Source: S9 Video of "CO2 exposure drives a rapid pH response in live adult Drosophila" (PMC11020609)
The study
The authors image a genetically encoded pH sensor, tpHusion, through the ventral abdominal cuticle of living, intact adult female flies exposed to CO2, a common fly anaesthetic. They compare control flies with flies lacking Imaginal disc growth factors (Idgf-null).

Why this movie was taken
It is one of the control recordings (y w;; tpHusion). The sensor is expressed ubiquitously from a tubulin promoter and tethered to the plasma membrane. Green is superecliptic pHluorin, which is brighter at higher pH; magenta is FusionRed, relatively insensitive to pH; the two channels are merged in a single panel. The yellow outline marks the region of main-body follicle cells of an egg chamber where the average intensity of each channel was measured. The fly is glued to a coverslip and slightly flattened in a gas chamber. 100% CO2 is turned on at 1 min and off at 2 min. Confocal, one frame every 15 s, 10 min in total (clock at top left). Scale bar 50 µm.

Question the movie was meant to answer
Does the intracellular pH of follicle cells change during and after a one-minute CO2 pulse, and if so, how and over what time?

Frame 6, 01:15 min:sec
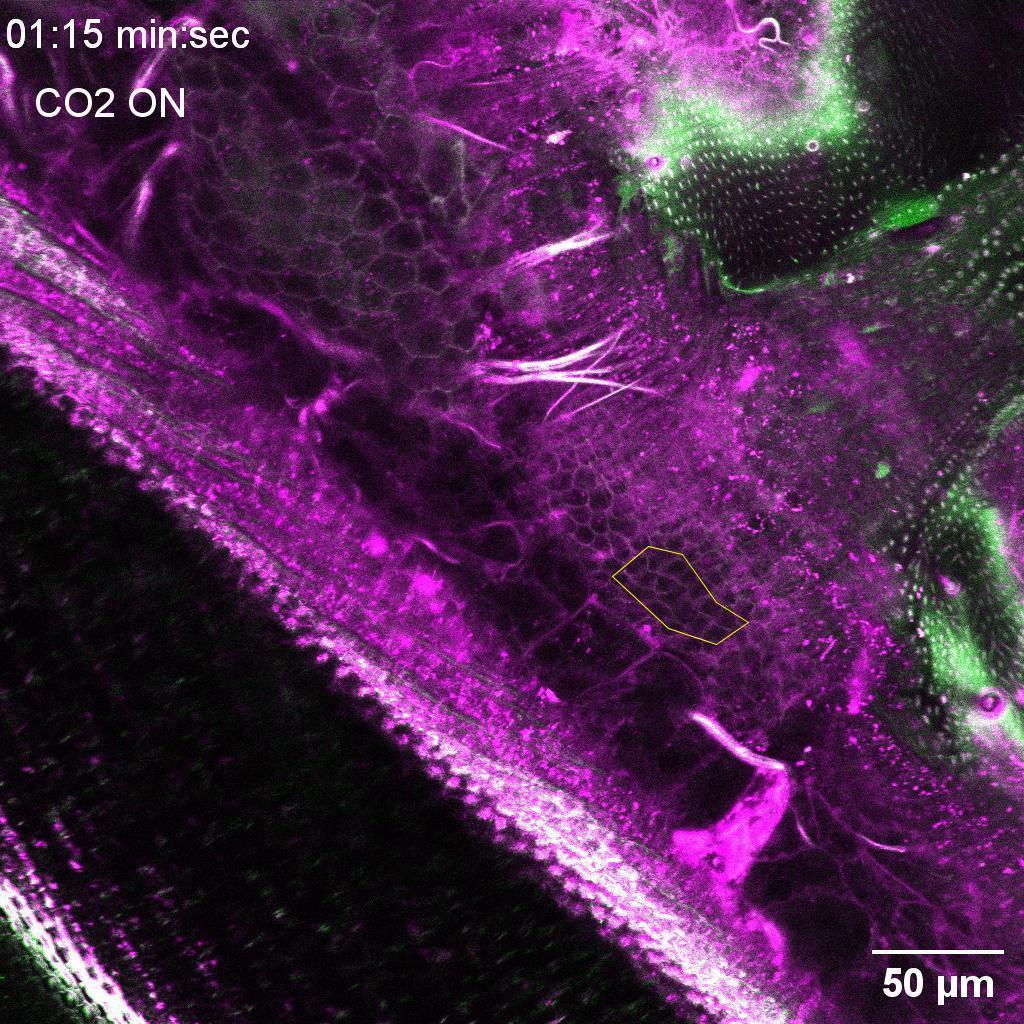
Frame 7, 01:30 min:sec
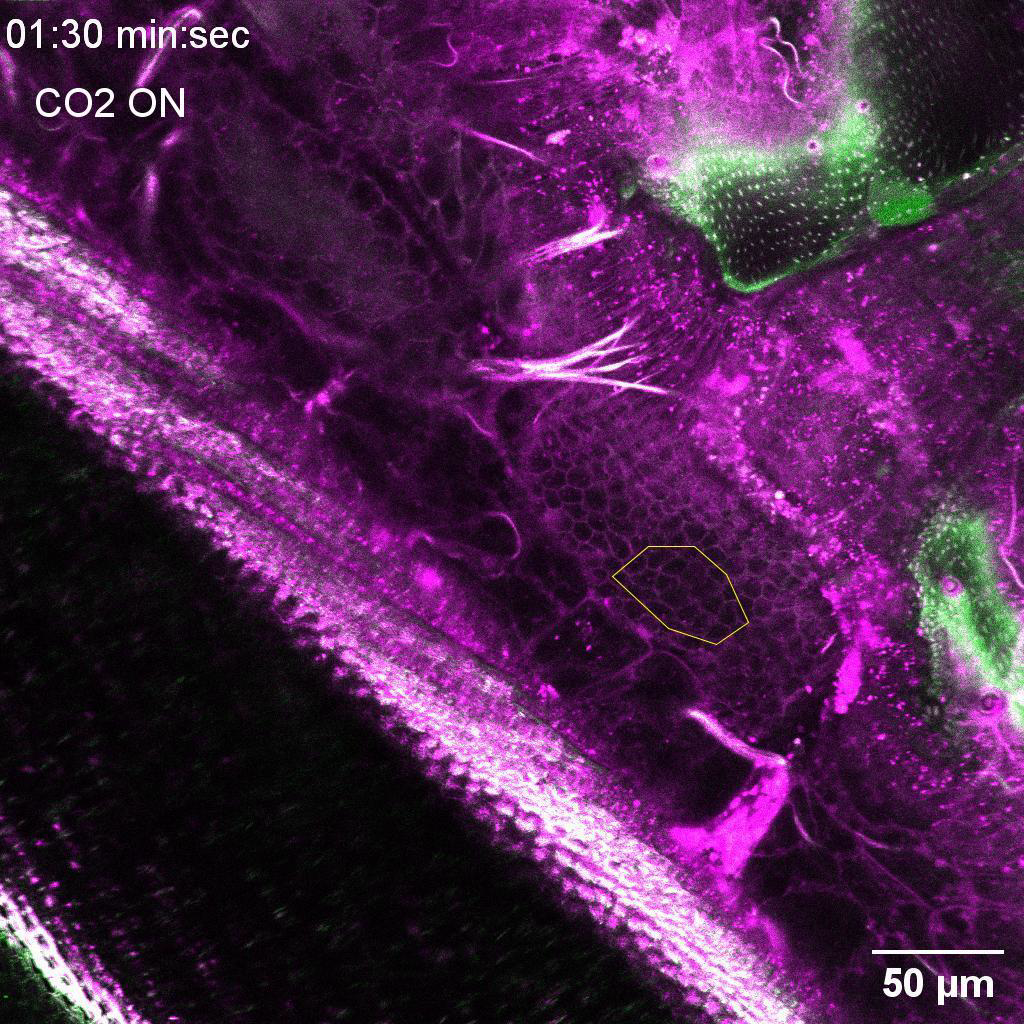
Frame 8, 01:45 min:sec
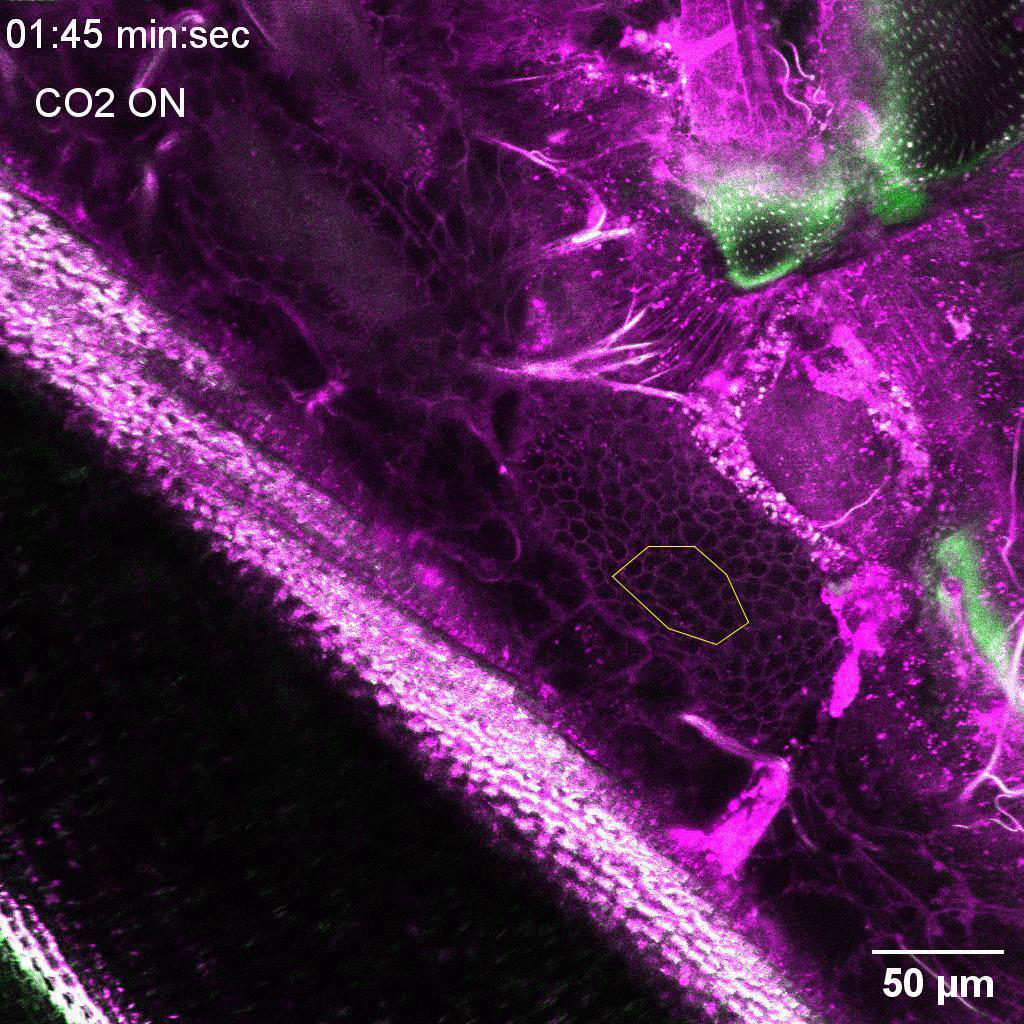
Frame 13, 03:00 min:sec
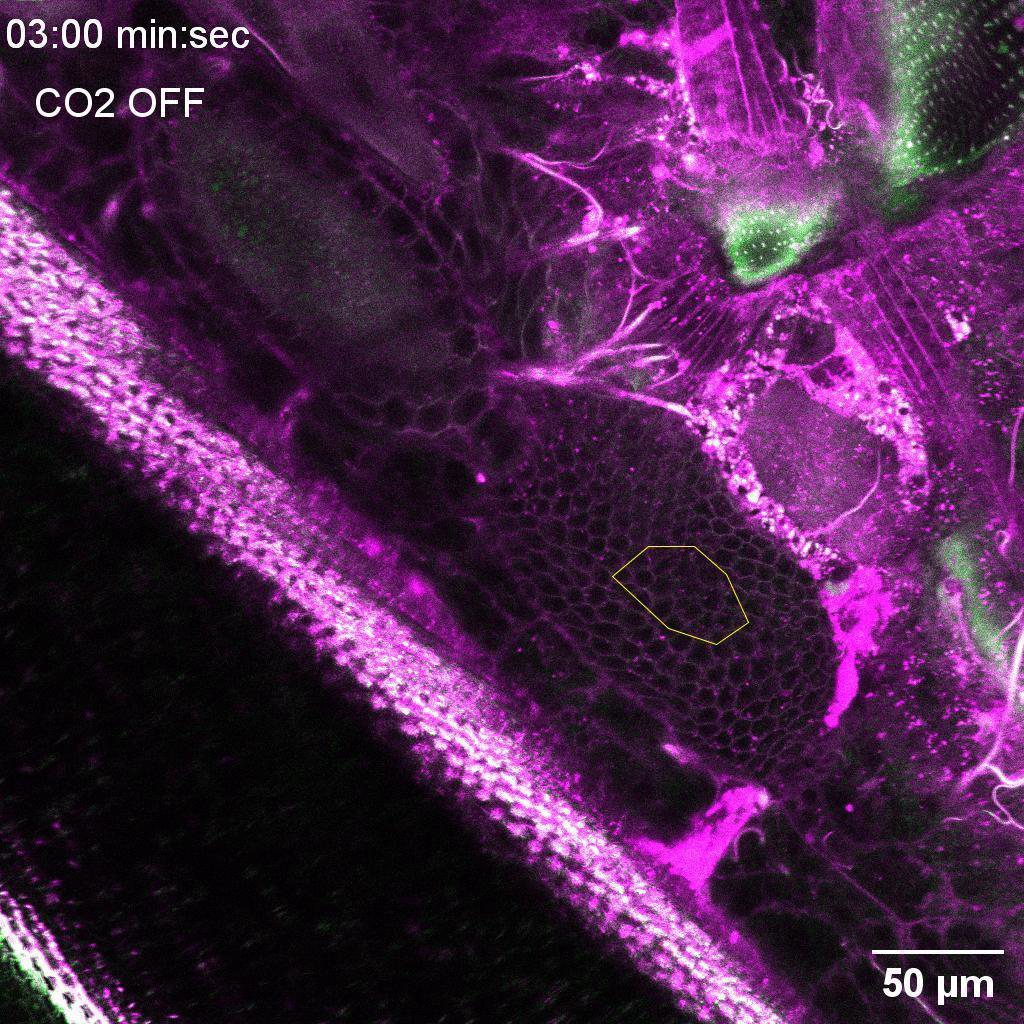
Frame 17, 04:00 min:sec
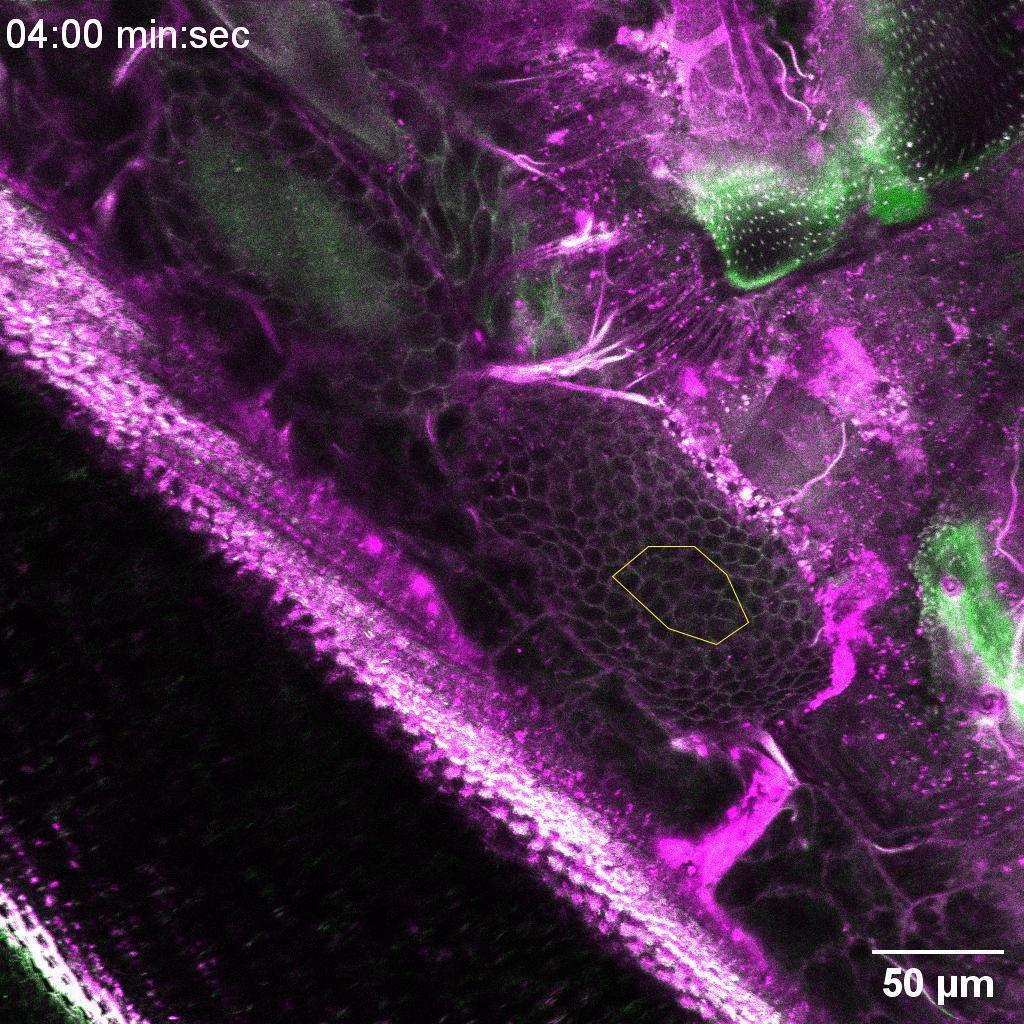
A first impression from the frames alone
Ovary falls still under CO2, and reversing contractions return only after most of the lost pHluorin ratio is regained. Frames show: organs shift before the gas, lurch at 01:00-01:15, are nearly still sideways until about 02:15, and reverse direction again only from about 03:30-04:00, when the outlined cells have regained over half of the lost ratio. Established: ovariole sheath contractions are largely myogenic, so block of transmission at nerve-muscle junctions need not explain the arrest. Inference: acid inside the muscle, or a direct CO2 effect on its calcium handling or channels, may stop the sheath, with a pH at which beating resumes. The background asks only about follicle cells, so this is an extra readout.

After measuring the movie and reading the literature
Fly ovary nearly stops moving under CO2
In six recordings of living flies given one minute of CO2, ovary movement fell below its pre-gas level late in the pulse, clearly so in four, and came back over the next one to two and a half minutes at no single pH-sensor level; why it stops was not tested.

What stops the ovary cannot be told from these movies: there is no nitrogen control, no muscle pH, no fast imaging and no run without gas. What can be said is that it moves less, and when.

The fly ovary is rarely quiet, because its muscle sheaths contract in bursts by themselves. In this movie tissue patches in the outlined egg chamber moved about 13 px per 15 s before the gas, lurched 55-61 px as it came on, then moved only 2-4 px per step from 01:30 to 02:15. None of 18 later windows of that length was as quiet, although single later steps were. Patches matched better during the arrest than before it and the cuticle stayed fixed, so dim signal and stage motion do not explain it. A one-way shift followed at 02:30-03:00, and reversing motion from about 03:30. By then the ratio had regained 39-49% of its loss: about half, not 'most'.

Across the six movies opened, three further control or wild-type and two Idgf-null besides this one, movement late in the pulse was below the pre-gas mean in 6 of 6, but below every later window in only 4. S10 and S16 fail that stricter test and show small reversing motion at frames 8-9.

Restart at one sensor level is not supported. It falls near half recovery in main, S5 and S1, near a quarter in S16, and is ambiguous in S10 and S2. A literal automatic rule puts it still earlier in most flies. The sensor was read in follicle cells, so muscle pH remains unknown.

In 4 of 6 movies the early shift after the gas opposes the displacement at gas-on, as if posture were lost and partly regained; S10 does not show this and S16 could not. I infer a general anaesthetic effect on the abdomen that includes the ovary. A direct effect on the sheath is possible, since ovary rhythms are myogenic and the ovariole sheath has no detected direct innervation (PMC1526757), but it is untested.

The paper mentions dramatic peristaltic movement as an imaging problem and plots only fluorescence. The effect is expected: Bellymount's authors reported that CO2 inhibits gut peristalsis and body movement (PMC7004386). What remains new is the ovary and a rough time course beside a pH sensor. With 15 s sampling and a shifting focal plane, contraction frequency cannot be given.

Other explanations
Probabilities overlap, since causes can act together.

1. Acid inside sheath muscle stops beating, with a restart pH: about 0.15. For: motion and ratio fall and recover over the same minutes in 6 of 6; acidosis weakens vertebrate striated muscle (PMC12467537). Against: no shared level at restart. Main 39-49%, S5 about 47%, S1 about 50-65%, S10 17% or 40-45% depending on criterion, S16 about 26%, S2 about 20% or 90% depending on criterion (hand arithmetic). Two of six are therefore ambiguous and one clearly early. The sensor was read in follicle cells, not muscle, and is uncalibrated.

2. Lack of oxygen: about 0.2. 100% CO2 also removes oxygen and there is no nitrogen control.

3. Loss of body-wall tone, ovary carried passively: about 0.3 as a substantial part. For: opposed shift in 4 of 6 and focal-plane return in main. Against: local non-rigid motion also falls.

4. Ordinary quiet gap between bursts: about 0.05. For: myogenic bursts have quiet periods; main has later still steps; S10 and S16 have later windows as quiet. Against: the same interval is low in 6 of 6.

5. Artefact of dim signal, outline locking, focus or repeated frames: under 0.05 for the drop in motion (high match rates, drift detected in dim frames, no duplicates in main). Focus change and 15 s sampling still prevent any statement on contraction frequency.

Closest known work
Nearest: PMC7004386 (Bellymount; opened). CO2 inhibited midgut peristalsis and overall body movement in the same kind of mount. Left as new: the ovary, and a rough time course of arrest and return beside a pH sensor, in six flies.
PMC1526757 (opened): myogenic rhythms of ovary, ovariole sheath and oviduct; isolated ovarioles about 2.9 contractions/min, peritoneal sheath 5.7/min; ovariole sheath without detected direct innervation. No CO2 test in the passages read.
PMC4609961 (opened): cites CO2 blocking fly nerve-muscle glutamate receptors, acidifying haemolymph and slowing the heart; reports CO2-specific and anoxic effects on later motor behaviour. No ovary in the passages read; its cited primary source was not read.
PMC11708215 (opened): pulsed CO2 anaesthesia to image oogenesis in vivo; no measurement of ovary arrest in the passages read.
PMC8546075 (opened): CO2 used to minimise fly motility.
PMC12467537 (opened): review, acidosis weakens vertebrate striated muscle.

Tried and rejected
Phase correlation on whole boxes rejected for the egg chamber: it locked onto the drawn outline. Block matching excluding outline pixels replaced it. The automatic rule 'first reversal fraction of 0.15 or more after arrest' fired at frame 9 in main, S1 and S16, 11 in S2, 13 in S10 and 16 in S5. I did not use it alone because in main and S1 it caught shifts of about 4-7 px; restart was judged from sustained reversal plus non-rigid motion, which is a judgement made after seeing the data. Taken literally, that rule puts restart at 0-20% recovery in five of six flies, against the reader's claim. Automatic extraction of the outlined area failed after frame 5, so the background-corrected ratio test was not obtained and the fixed box of a check was used. Searches for CO2 arrest of fly heart, visceral or ovarian muscle gave no closer paper.

